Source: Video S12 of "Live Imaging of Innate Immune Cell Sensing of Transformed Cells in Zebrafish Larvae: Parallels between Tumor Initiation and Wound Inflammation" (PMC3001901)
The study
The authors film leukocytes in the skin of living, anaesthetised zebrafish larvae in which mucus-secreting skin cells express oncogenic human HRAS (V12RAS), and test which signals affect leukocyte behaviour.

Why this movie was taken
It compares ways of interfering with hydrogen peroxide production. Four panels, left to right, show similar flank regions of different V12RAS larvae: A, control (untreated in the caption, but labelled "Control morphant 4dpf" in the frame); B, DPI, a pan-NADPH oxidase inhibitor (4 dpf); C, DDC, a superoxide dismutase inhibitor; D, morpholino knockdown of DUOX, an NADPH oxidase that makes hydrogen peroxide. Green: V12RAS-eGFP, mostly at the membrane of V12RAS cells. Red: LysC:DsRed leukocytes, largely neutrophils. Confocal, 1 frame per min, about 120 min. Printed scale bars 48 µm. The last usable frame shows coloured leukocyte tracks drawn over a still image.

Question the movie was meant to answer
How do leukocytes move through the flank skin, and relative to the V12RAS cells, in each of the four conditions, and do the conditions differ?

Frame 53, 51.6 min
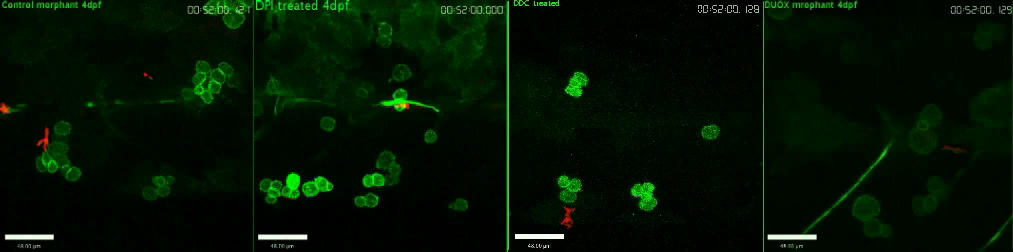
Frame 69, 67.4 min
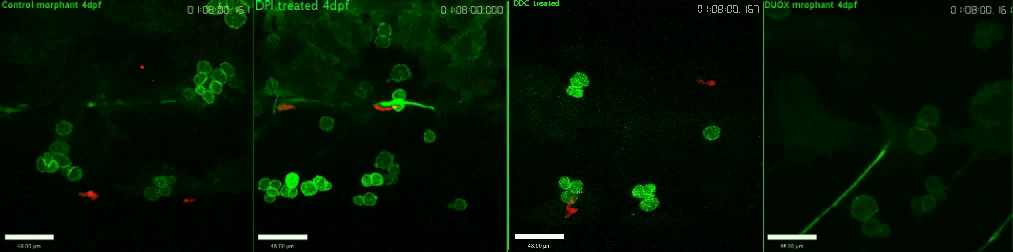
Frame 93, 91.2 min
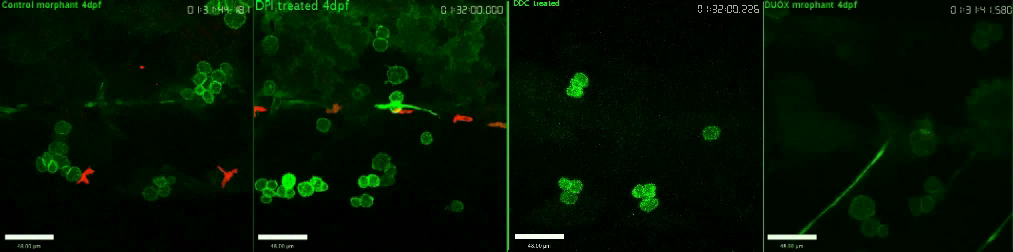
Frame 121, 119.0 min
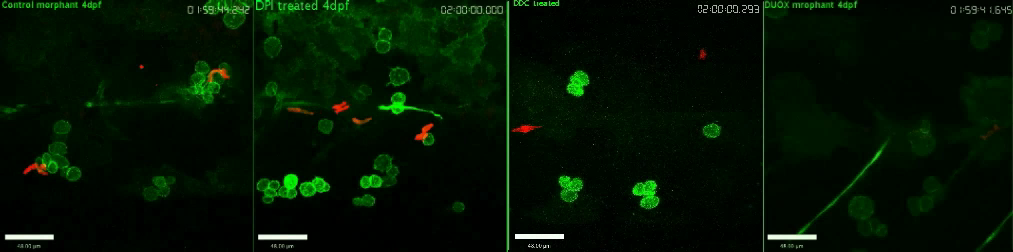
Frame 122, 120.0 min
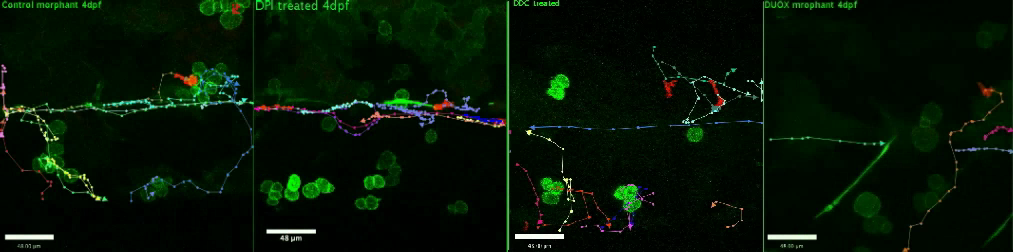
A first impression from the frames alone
One control leukocyte may visit two separate V12RAS groups in series. Seen: a leukocyte leaves the dim ventral group at 85 min, becomes three-armed and moves away (88-92 min). A leukocyte then climbs near the field edge (95-99 min), and one lies on the upper cluster at 102 min. The final track overlay has a continuous-looking loop from the dim group up to the strand and cluster. Inference: the leukocyte that leaves one group may be the one that finds the next, which would be surveillance of many targets rather than independent arrivals. Two leukocytes are visible at 95 min, so identity is not certain. The notes treat these visits as separate.

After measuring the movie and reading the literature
One immune cell visits two oncogene-cell groups
In the control fish larva one immune cell leaves a small group of oncogene-carrying skin cells and reaches another about 17 minutes later, a behaviour the authors already describe in their text and draw as one track in their figure.

What could not be tested comes first: whether leaving one group raises the chance of finding another. That needs many departures, original 3D tracks and marked cells; this movie gives one clear success in six followed departures.

What is seen is firm. In the control panel a red leukocyte reaches the dim ventral V12RAS group at frame 84, leaves by frame 88 with a changing two- or three-armed shape, climbs the right edge and lies on the upper cluster at frames 104-105. It is detected in every frame. Its steps average 11.3 µm per minute, and no other detected leukocyte is within 31 µm; a lower threshold reveals no hidden cell beside it. The leukocyte that made identity doubtful at 95 min is visible at the same time, stays lower and fades. The authors' overlay draws one track. Limits: the cell is clipped by the field edge, most at frame 99; contact is judged in projection; identity is lost after frame 107.

The surveillance reading is only partly supported: one cell did visit two groups. Walks made from this cell's own steps reach the upper cluster in 10-16% of runs, which suggests an ordinary event. Walks made from other control tracks reach it in 3-4%, which is against that reading. Both start from an event chosen because it succeeded. I do not claim directed search, nor exclude it. A second apparent trip in this panel proved to be a pass-by along the strand and is withdrawn.

In other movies, one likely trip occurs in Video S3C. I verified none in sampled frames of S5B or S7B. In the eGFP control the leukocytes visited no green cell in the frames viewed.

The finding is already in print. The source paper says leukocytes contact V12RAS cells and 'then migrate away again toward another V12RAS+ cell clone', and Figure 6H plots this very route as one blue line. So the paper does not treat these visits as separate. A 2015 paper on the same model says immune cells stay briefly at one clone 'before moving on to visit adjacent clones'. Nothing in the observation is left as new; a between-clone transit rate against a proper null was not seen in the passages read.

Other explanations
1. Different leukocytes at departure and arrival. For: clipping at the field edge at f97-100. Against: detected in every frame, no other detected leukocyte within 31 µm, none hidden at lower threshold, the second cell accounted for separately. Likelihood 0.03.
2. Undirected walking that meets a second group. For: 10-16% with own steps; the paper calls the movement random-walk-like. Against: 3-4% with pooled steps. Not excluded, about 0.5.
3. Attraction by the second group, for example by H2O2. For: the paper's DPI and DUOX morpholino results; pooled-step null 3-4%. Against: no H2O2 read-out here; one selected trip. Not excluded, about 0.5.
4. Repeated frames or clock jump. Against: no duplicate frames (minimum mean frame difference 1.0); the panel A clock offset of about 16 s is present by f82, before the event. Under 0.02.

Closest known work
PMC3001901 (source, opened): same behaviour in text and the same cell's track in Fig 6H.
PMC4585460 (EMBO J 2015, passages opened), nearest outside the source: same model; immune cells 'remain at one pre-neoplastic clone for brief periods before moving on to visit adjacent clones' (its Fig 2B, Movie S1). Same phenomenon, other movies.
PMC8120001 (2021, passages opened): automated counts and durations of leukocyte-clone interactions; no clone-to-clone transition rate seen in the passages read.
PMC3398414 (passages opened): neutrophil speed near clones falls with a COX-2 inhibitor; serial visits not the subject there.
Left as new: nothing in the observation. Only the quantitative question remains, and this movie cannot answer it.

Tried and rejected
Identity swap with the leukocyte appearing at f96: rejected.
A second control trip (track 6, upper cluster to left group, f35-66), which I first counted as a repeat: withdrawn. It enters along the strand from the right edge and scores as near the upper cluster only at a 3 µm margin or more, not at 0, so it is a pass-by.
Trip above chance: undecided, 10-16% against 3-4% by choice of null.
DDC panel: leukocytes touch both lower groups, but no one cell could be linked between them.

